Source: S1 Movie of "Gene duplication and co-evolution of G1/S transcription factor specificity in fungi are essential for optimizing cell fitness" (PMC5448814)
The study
In budding yeast (Saccharomyces cerevisiae), G1/S genes are controlled by two complexes, SBF (DNA-binding subunit Swi4) and MBF (DNA-binding subunit Mbp1). The authors replace the DNA-binding domain of Swi4 or Mbp1 with those of other fungi and examine growth, cell shape and gene expression.

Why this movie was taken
It shows the mbp1Δ strain, which lacks Mbp1 but keeps its own, unmodified Swi4. It is the reference for strains with a chimeric Swi4 in the same mbp1Δ background; a companion movie shows one of these. Cells are unsynchronized and fixed in place on concanavalin A-coated slides. The caption says confocal live imaging; the frames are a single greyscale panel that looks like transmitted light, and no fluorescent marker is mentioned. One image every 2 min for 5 h; the printed clock (h:min:s) runs from 00:00:00 to 04:59:59. Scale bar 10 µm. Medium and temperature for the movie are not stated.

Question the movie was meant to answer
How do cells of this strain grow and divide over 5 h, and what shape and arrangement do they and their progeny have?

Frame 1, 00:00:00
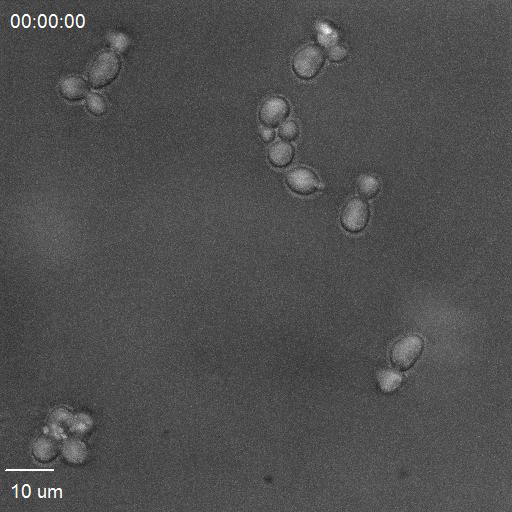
Budding yeast cells commit to division at Start, in late G1, when SBF and MBF drive expression of the G1/S genes. From other work, Cln3-Cdk1 relieves Whi5 inhibition of SBF, whose Swi4 subunit directs expression of the cyclins CLN1 and CLN2 and of genes for bud and wall growth; MBF, through Mbp1, mainly controls DNA replication genes and also represses them outside G1. Cells without Mbp1 are viable, partly because those genes lose repression rather than falling silent, and Swi4 can still drive the cyclins. The movie therefore asks whether native Swi4 alone supports regular budding, separation and normal shape, as a baseline for the chimeras.

The population is unsynchronized, as expected. One ovoid cell in the central chain carries a bud only about 1 µm wide at its tip, so it has probably just passed Start, since bud emergence follows Cln-Cdk1 activation. Other large cells, about 6-8 µm long, touch smaller round partners of 4-5 µm; these could be large buds or daughters already divided but still attached, because transmitted light shows neither nuclei nor septa. Cells are round to ovoid, singly paired or in small groups, with no elongated buds. A tight cluster holds irregular, refractile material, possibly dead or damaged cells.

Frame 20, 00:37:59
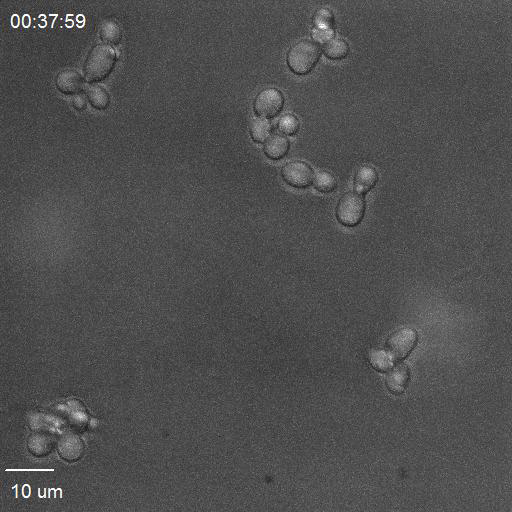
Native Swi4 is evidently enough to keep these cells passing Start without Mbp1, because new buds emerge in several groups and grow quickly. The chain cell's bud widens from about 1 to 4-5 µm while its mother barely changes, as expected when Cdk1-polarized actin directs secretion and wall synthesis into the bud. In the lower-right pair, a bud appears beside the mother-partner junction within about 12 min and measures roughly 4.5 by 6 µm at 38 min, pushing the older partner aside.

Later, smaller buds appear at other junctions: between the two round cells of the upper-left group from about 24 min (near 2 µm at 38 min), then in the right-hand pair and between the large upper-left cell and its partner. Rebudding there suggests those partners had already divided, so they were probably attached daughters. Budding next to the old division site fits the axial pattern of haploids, though ploidy is not stated. The tight cluster also buds, so at least part of it is alive, not dead as I suggested. New buds are round to ovoid.

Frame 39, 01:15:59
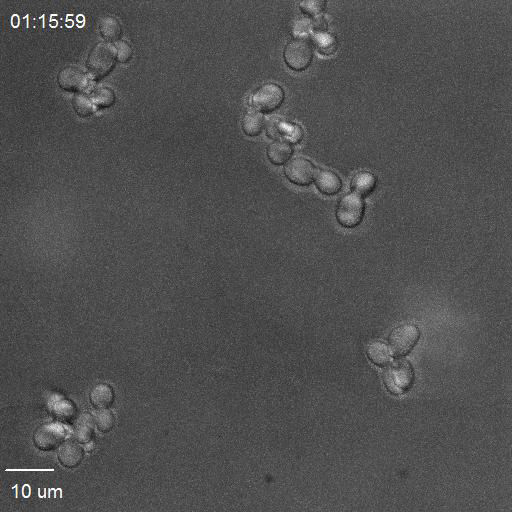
Buds that emerged earlier are now reaching daughter size, and some are slowing. The chain cell's bud widens only slightly, to about 5 µm. Slowing fits the known shift from polarized bud growth to mitosis, but nuclei and septa are unseen, so I cannot say whether it has divided. The upper-left cell's tiny junction bud, an earlier-stage one, reaches about 4 µm, as does the bud between that group's two round cells, while the mothers barely enlarge.

The lower-right bud keeps broadening, to an outline of about 6 by 7 µm. Part of that gain is a second body: a bright feature lies over this newest bud and by about 1 h a separate rim shows on one side, probably a further bud or cell stacked out of plane. The older partner beside it stays near 5 µm.

The tight cluster opens abruptly between about 50 and 56 min, when two rounded cells swing or settle outward. That is mechanical rearrangement, probably driven by crowding, not growth. Much of its "irregular" material now looks like stacked, out-of-focus cells, weakening my dead-or-damaged reading. The right-hand junction bud can no longer be followed clearly. Progeny stay round to ovoid and clumped.

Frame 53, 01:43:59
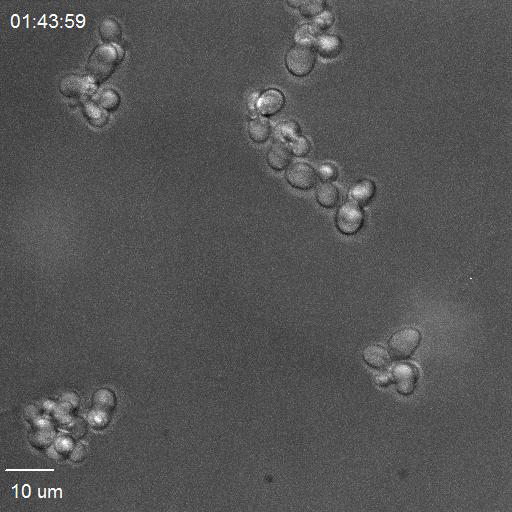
Mothers are now starting a second cycle, so native Swi4 supports repeated passage through Start without Mbp1. In the central chain, a tiny bud becomes clear at about 1 h 24 min at the junction between the chain cell and its daughter-sized bud, then reaches roughly 4 µm as that partner is pushed aside. If the chain cell is its mother, two buds of similar small size appear some 85 min apart, and the first bud had very probably divided before this one emerged. Known Ace2-dependent septum degradation [PMC6181423] would then loosen the pair, although they remain in contact.

In the lower-right group, the two overlapping outlines at the newest bud's site come apart within 2 min, between 1 h 24 and 1 h 26 min: one tips out of focus and a bright-topped body about 5 by 6 µm stays in view. That supports two stacked bodies there, and the remaining one then lengthens slightly. A small body beside it, distinct by about 1 h 38 min, is probably a bud, but the tipped cell may contribute. The tight cluster adds several rounded lobes, and its small peripheral bud reaches about 3-4 µm, so the cluster is largely proliferating, though focus shifts may exaggerate the gain. Progeny remain unelongated.

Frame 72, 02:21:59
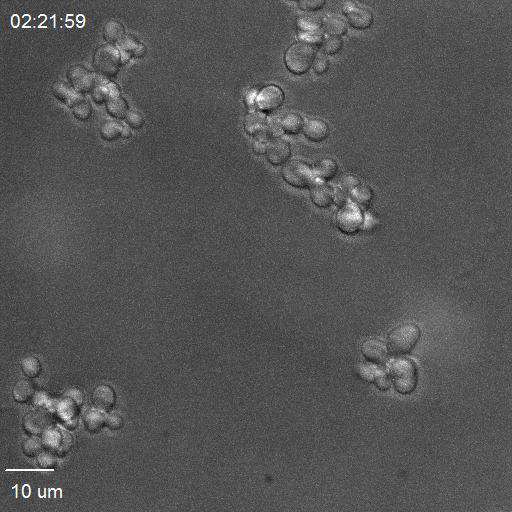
Budding is now staggered throughout the colony, so native Swi4 keeps sending successive cells past Start without Mbp1. The clearest case is one of the two rounded cells that had swung out of the tight cluster: from about 1 h 56 min it buds on its free side, and the round bud is nearly 3 µm wide by 2 h 22 min. The large ovoid cell at the lower edge of the top group carries a new bud about 3 µm wide. In the central chain, a small bud appears on one cell's flank around 2 h 04 min and grows to about 3 µm, and a lobe beside the large end cell, first seen near 2 h, enlarges. Two buds emerge at the outer end of the upper-left group from about 2 h 10 min, one reaching 3-4 µm. Their bearers are modest in size, so some may be daughters in their first cycle, but I cannot trace the lineage.

Cells also shift in abrupt steps, much faster than growth. One central-chain cell swings outward between about 1 h 56 min and 2 h 04 min, and two leave the tight cluster's edge between 2 h 16 and 2 h 18 min. Growing buds probably push against neighbours held only by loosened septa or weak slide adhesion. The lower-right group enlarges mainly through its small buds. Progeny remain round to ovoid.

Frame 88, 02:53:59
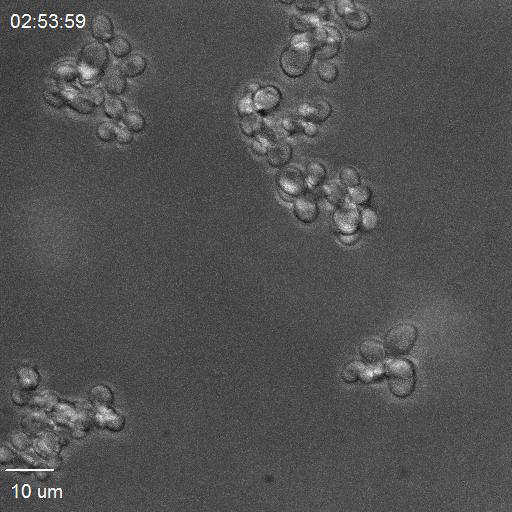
Growth is increasingly spreading out of the focal plane, because buds formed on crowded surfaces have little room sideways. In the central chain, a rounded rim appears beneath the large end cell by about 2 h 38 min, and another beneath the large ovoid cell by about 2 h 48 min. Both are probably new buds, although a displaced neighbour could look similar. The small partner beside the end cell rounds up to about 4 µm, and the outer buds of the upper-left group fill out toward 4 µm while staying round.

Cells also keep repositioning faster than they grow: a gap opens across the chain around 2 h 44 min and is later bridged again, and the small cells of the lower-right group tip over one another before swinging outward. The top group's bud now lies apart from the large ovoid cell, so my assignment of that cell as its mother is uncertain; the smaller neighbour may bear it. The tight cluster spreads and blurs as cells overlap, so it cannot be counted, nor cell death inferred.

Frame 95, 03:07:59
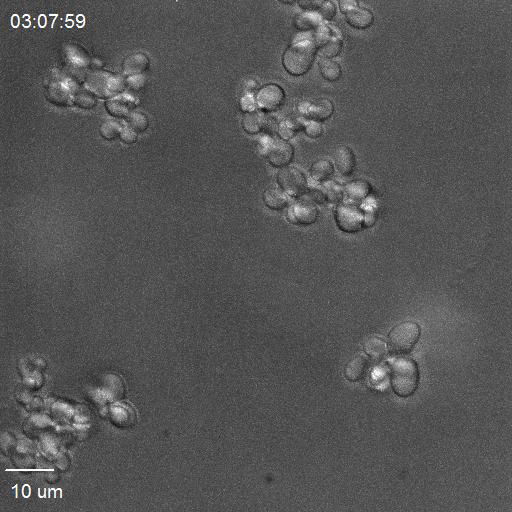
Rearrangement of crowded, growing cells dominates this interval. Between about 3 h 00 and 3 h 04 min the upper-left group folds abruptly into a more compact, partly stacked mass, while its outer trio of small round cells hardly moves. That is too fast for growth, so growing buds probably built up pressure until weak cell-cell or slide contacts gave way.

In the central chain, the object beneath the large ovoid cell swings out within 2 min as a round cell about 4-5 µm wide. That is large for a bud begun only about 10 min earlier, so it was probably an older bud or a neighbour already hidden there, correcting my new-bud reading. The rim beneath the end cell does not vanish: it rotates round that cell between about 2 h 56 and 3 h 02 min and persists at its side as a small round body next to the earlier small partner. A real bud or small cell was therefore there, though its mother is unproven.

Slower growth probably continues: a small cell on the chain's side branch fills out toward 4 µm, and small lobes appear at the tight cluster's upper edge, possibly new buds. Visible outlines remain round to ovoid.

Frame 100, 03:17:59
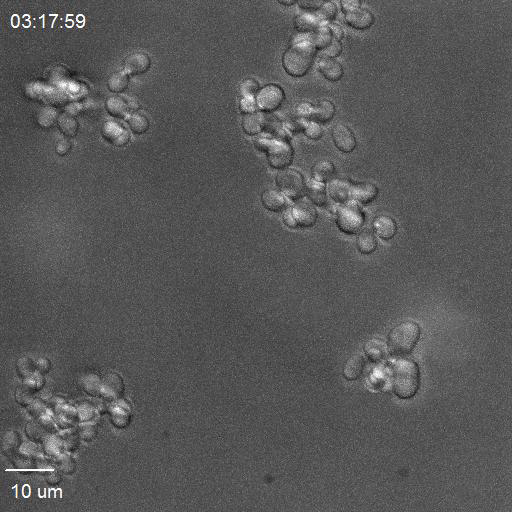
Cell separation is evidently working without Mbp1. An unbudded ovoid cell about 4-5 by 6 µm leaves the central chain between 3 h 08 and 3 h 10 min and stays clear of its neighbours, so any septum joining it to them had been broken, presumably by the Ace2-dependent enzymes. In the same step two round cells, about 4-5 µm wide, swing out from the end of the chain. They are not new: one is the small partner that had rounded up beside the large end cell, the other the body that had rotated out from beneath it, so both are earlier buds or daughters changing position.

The upper-left group opens by 3 h 10 min, exposing an ovoid cell with an attached bud about 3 µm wide, and folds into a bright pile again by about 3 h 16 min, as an inner pair and the outer round cells part from it. Growth pressure alone would not reverse like this, so my explanation of its folding was too simple. The other groups scarcely move in the opening step, so a whole-stage shift is not the cause; poor adhesion and local fluid movement probably contribute.

Growth itself is modest: a small cell in the top group broadens, perhaps by budding. The tight cluster shows more separate rounded outlines, partly through rearrangement, and visible progeny remain unelongated.

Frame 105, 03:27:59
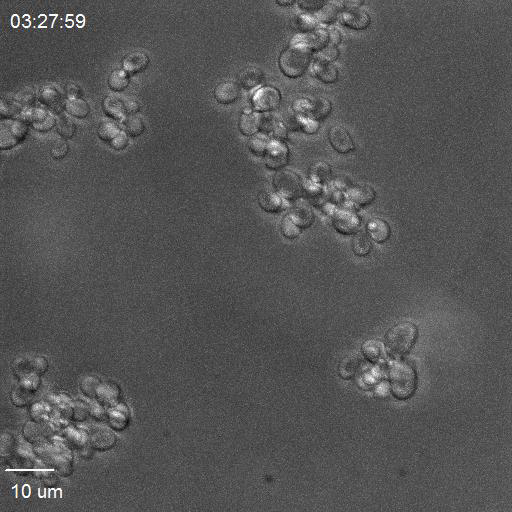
Crowded cells are unstacking faster than they grow, showing that progeny had accumulated above and below the focal plane. Between about 3 h 20 and 3 h 22 min the upper-left group unfolds into a flatter sheet, exposing a large cell about 7 µm wide and many round to ovoid neighbours that must already have existed. At the outer end of the central chain, a round cell of about 5 µm swings out over roughly 4 min, again too large and fast for a new bud.

An ovoid cell at the tight cluster's edge swings out, back and out again, as if tethered at one contact, so looseness alone does not prove full separation.

Budding probably continues underneath. A rounded lobe about 3 µm wide becomes visible in the lower-right group, either a bud or a hidden cell turning into view. The isolated ovoid cell shows a small point at one end in the latest frame, perhaps an emerging bud and so passage through Start, but it needs to persist. No elongated buds appear.

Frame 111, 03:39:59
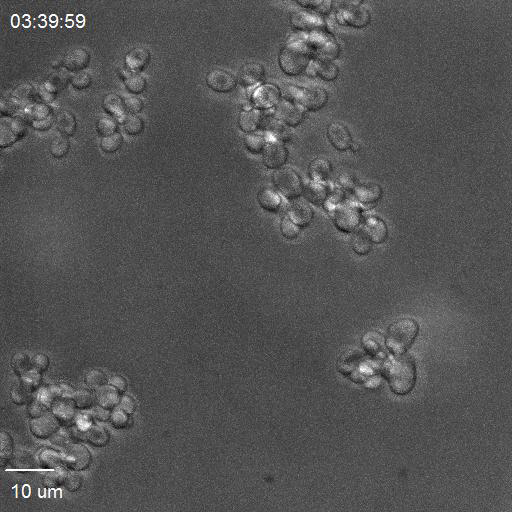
The isolated ovoid cell has now clearly passed Start: the point at its end persisted and grew into a bud about 1.5 µm wide, while the mother hardly changed. It was unbudded when it left the chain, so this is the movie's cleanest evidence that native Swi4 permits polarized bud emergence without Mbp1. Because the cell has no touching neighbours, a hidden cell turning into view is unlikely.

Elsewhere, rearrangement exceeds growth. The tight cluster's outer lobe fans out within about 2 min, and the cluster's lower part then draws away, exposing many separate round cells about 3-5 µm wide. They must already have existed, so this supports stacked progeny rather than a burst of budding. Two cells swing outward from the upper-left group between about 3 h 32 and 3 h 36 min; a small lobe beside them may be a bud. The chain's round outer cell turns to show an ovoid outline, so apparent roundness partly depends on orientation. No elongated buds are visible.

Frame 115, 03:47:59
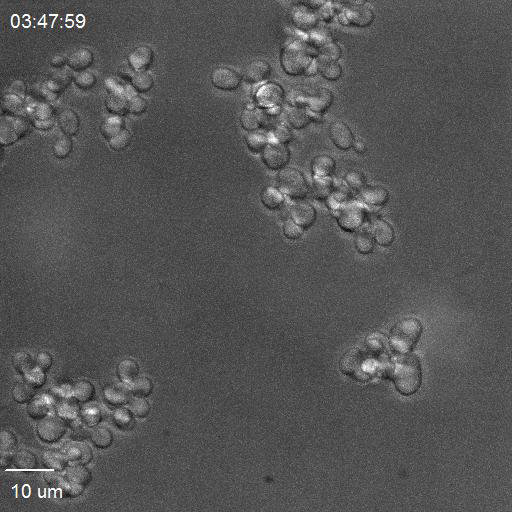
The isolated ovoid cell is still directing growth into its bud, which becomes rounder and widens from about 1.5 to just over 2 µm in 8 min while the mother hardly changes. This steady enlargement is what polarized secretion after Start would produce, and it strengthens the evidence that native Swi4 supports normal early budding without Mbp1. The small lobe on the upper-left group's outer trio also persists and is now a distinct round body of nearly 3 µm, so it is more likely a bud, though some of its clarity may come from focus.

The larger changes are mechanical. The tight cluster's outer lobe breaks away as a unit between about 3 h 42 and 3 h 44 min and stays apart, its round cells, roughly 4 µm wide, still touching. Internal contacts therefore seem to hold better than those to the main mass. The small group beside the upper-left group folds into a stack by 3 h 48 min, hiding cells, not losing them. No elongated buds appear.

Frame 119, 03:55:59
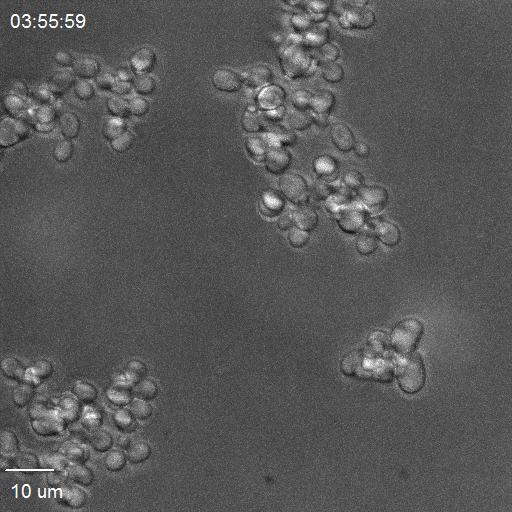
The isolated ovoid cell keeps growing through its bud, which widens from just over 2 to nearly 3 µm in 8 min and stays round while the mother hardly changes. About 28 min after it first appeared as a point, the bud is still attached and enlarging, as expected before division. This continues to support normal bud growth under native Swi4 without Mbp1, although DNA replication and mitosis cannot be seen.

Elsewhere, cells mainly rearrange. The folded group beside the upper-left group reopens within about 2 min, confirming that its cells were hidden, and later approaches the neighbouring trio. Two round cells, roughly 4-5 µm wide, swing out from the tight cluster between about 3 h 52 and 3 h 56 min, too large and fast to be new buds. In the central chain, a second rim appears beneath one bright round cell, probably a neighbour tipping under it; a small round body nearby may be a bud, but crowding leaves this uncertain. No elongated buds are evident.

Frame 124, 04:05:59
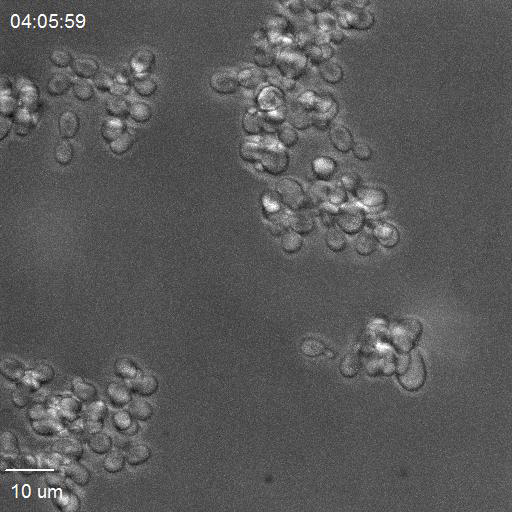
Cell separation and budding continue together without Mbp1: the lower-right group sheds a cell that is already in its next cycle. An ovoid cell about 4-5 µm long swings to the group's edge by 4 h 04 min and stands clear by 4 h 06 min, with a body about 1.5-2 µm wide at the end facing the group. That body is probably a young bud, placing the cell past Start. Its departure suggests that any septum linking it to the group had been broken, while the bud remains joined to its mother.

The isolated ovoid cell's bud also grows, from nearly 3 to about 3.5 µm, and is still attached about 38 min after it first appeared.

Other changes are mechanical. Part of the upper-left group folds away within 2 min, leaving an ovoid pair still touching. A round cell of about 4 µm swings out below the central chain, and the top group fans open around 4 h 04 min, exposing cells previously stacked. No elongated buds are evident.

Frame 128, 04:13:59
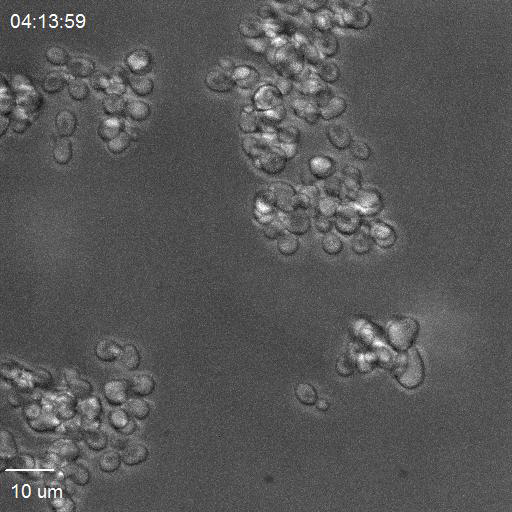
The cell shed by the lower-right group is carrying a true bud. It drifts nearly 10 µm from its earlier position and turns between about 4 h 06 and 4 h 10 min, and the small body stays joined to its end, then appears slightly larger and rounder, a little over 2 µm wide. Staying joined through that movement is what continuous mother-bud wall would give, and argues against a chance neighbour. The isolated ovoid cell's bud is about 3.5-4 µm wide and still in contact 46 min after it appeared; growth is slowing or hard to resolve, and cytokinesis cannot be judged.

At the tight cluster's edge, two cells about 5 µm wide break away together between about 4 h 08 and 4 h 10 min and remain touching, perhaps as mother and daughter. Their junction is bare at first, but a small bright body shows there by 4 h 12 min and is larger at 4 h 14 min, possibly a new bud or one turning into view. A body about 3 µm wide appears at a junction on the chain's side branch by 4 h 14 min, too suddenly for a new bud, so it was probably hidden. The lower-right group's unstacking exposes two large, tapered cells, but overlap may shape these outlines; clearly visible buds remain unelongated.

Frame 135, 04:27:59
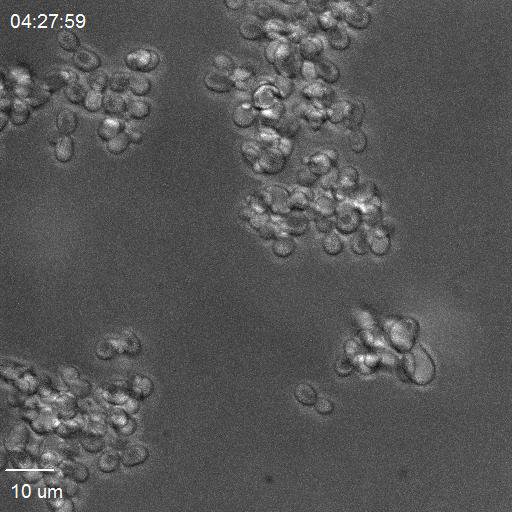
The cell shed by the lower-right group is in sustained bud growth: its bud widens from a little over 2 to about 3-3.5 µm in 14 min while the mother stays near 4 by 5 µm. This second, well-exposed example shows new growth still being directed into a rounded bud under native Swi4 without Mbp1. The bright body at the junction of the pair that left the tight cluster also persists and enlarges, so it is probably a bud formed beside an earlier division site.

The other exposed mother, which had left the central chain, swings back with its bud between about 4 h 14 and 4 h 20 min and touches the chain again. The two turn together and stay joined. About an hour after the bud appeared, it is a small ovoid roughly 4-5 µm long, but division still cannot be judged.

The side-branch body that appeared suddenly by 4 h 14 min persists and widens from about 3 to 4 µm, so it is probably a growing bud that had been hidden. In the lower-right group, a second outline emerges behind each large tapered cell. Overlap therefore explains part of their odd shape, although the lower cell still looks tapered. No elongated buds are evident.

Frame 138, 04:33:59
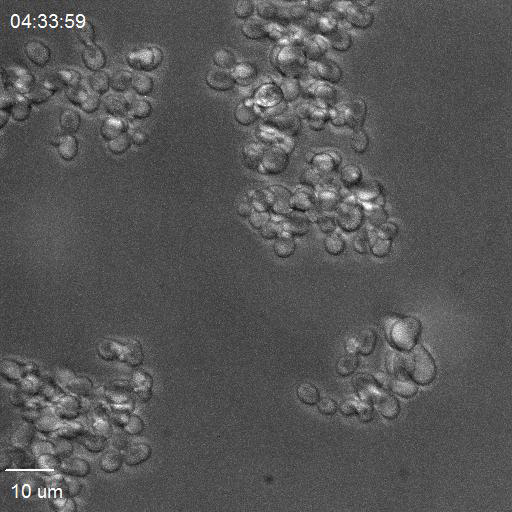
The lower-right group unstacks abruptly, showing how many progeny it had accumulated out of focus. Between about 4 h 30 and 4 h 32 min its smaller cells spread from a bright pile into a loose arc, and by 4 h 34 min the arc reaches the cell it shed earlier. The new outlines, mostly 4-5 µm long, are round to ovoid. They appear too fast for budding. No other group rearranges on this scale in the same step, so weak contacts probably gave way locally, perhaps aided by fluid movement.

The two large cells stay behind, and the lower one still looks tapered and about 8 µm long, so its size is not just overlap. It can be followed back to the bright-topped body seen at about 1 h 26 min at the site of the group's first new bud, when it was about 6 µm long. It is therefore more likely a cell born early in the movie that kept enlarging than an old mother.

The shed cell's bud stays joined and rounded, near 3.5-4 µm, with any further growth slight. In the upper-left group, an ovoid pair turns together while keeping a narrow junction, as a mother and bud would, and an unbudded cell of about 5 µm moves into the clear nearby. No elongated buds are evident.

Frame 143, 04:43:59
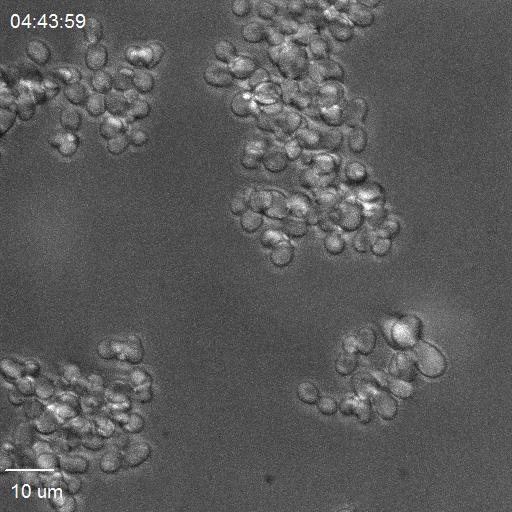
The large tapered cell of the lower-right group really is pear-shaped. As it swings outward over several minutes, its full outline clears the cell beneath it, showing a body about 8-9 µm long that narrows toward the neighbours it still touches. Overlap therefore does not explain the taper, as I had suggested. Its length was already about 8 µm near 3 h 14 min, so it enlarged mainly earlier, and no bud can be assigned to it. A delay at Start or an irregular growth pattern could produce this, but buds may have been hidden at its crowded narrow end, and one cell cannot be tied to loss of Mbp1. Nearby progeny remain round to ovoid.

In the central mass, stacked cells spread sideways between about 4 h 36 and 4 h 40 min and bridge the gap below them. This is too fast for growth, so they were probably hidden cells. At its lower edge, a round cell moves outward with a bright partner, perhaps mother and bud. An ovoid body at the outer edge, probably the bud of the mother that rejoined the chain, is nearly 5 µm long and remains in contact. The shed cell's bud gains slightly by 4 h 38 min, to about 3.5 by 4.5 µm, then holds steady.

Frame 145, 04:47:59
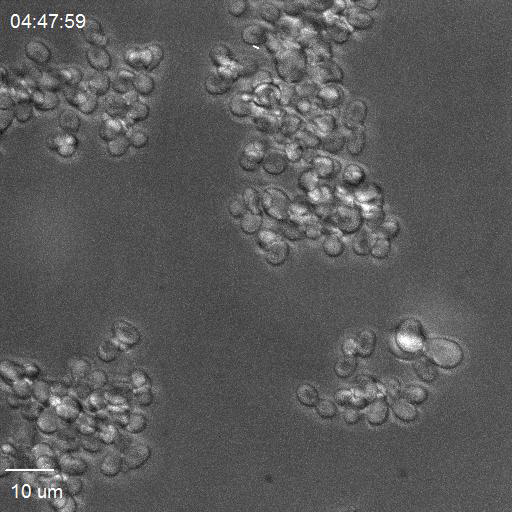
The large cells of the lower-right group now stay joined to each other while most of the smaller progeny pull away, so contact strength clearly differs within one group. The pear-shaped cell, still about 8 µm long, pivots outward slowly at first and faster by 4 h 48 min, and its narrow end stays against the large bright-topped cell. A hinge there would fit a remaining septum, or a mother-bud neck if they have not divided, but simple wall adhesion could do the same. One ovoid cell about 4-5 µm long remains beside the pear's base, while the others settle into a separate row, too fast for growth.

The pair that left the tight cluster at about 4 h 10 min turns as a unit, showing a large ovoid cell and a smaller round partner with the bright body still at their junction. That body has persisted and enlarged for over half an hour, so it is probably a bud rather than an overlap. The upper-left pile also spreads.

The shed cell's bud remains attached near 4 µm without measurable growth. No clear new or elongated buds appear.

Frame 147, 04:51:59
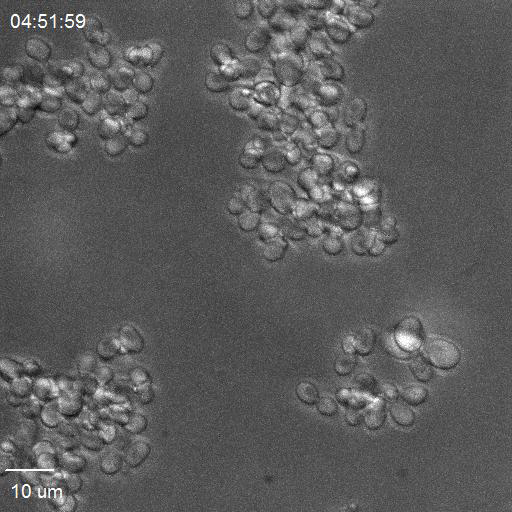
The population has settled into a pause at this timescale: cells shift by a few micrometres, and no bud clearly emerges or enlarges in 4 min. That is expected when buds widen by only about 1 µm in 8 min at best.

The lower-right group's swing has stopped. The pear-shaped cell stays against the bright-topped cell, whose lower side shows a second rounded outline, so an extra, partly hidden cell probably shares that site and the hinge is harder to assign. The shed cell and its bud remain joined.

The detached pair beside the tight cluster turns back with the bright body still between its two cells, which further favours a real bud or small cell over chance overlap. In the central mass, a lobe about 2.5-3 µm wide appears on an edge cell within 2 min, too fast for budding, so it probably turned into view. No elongated buds are evident.

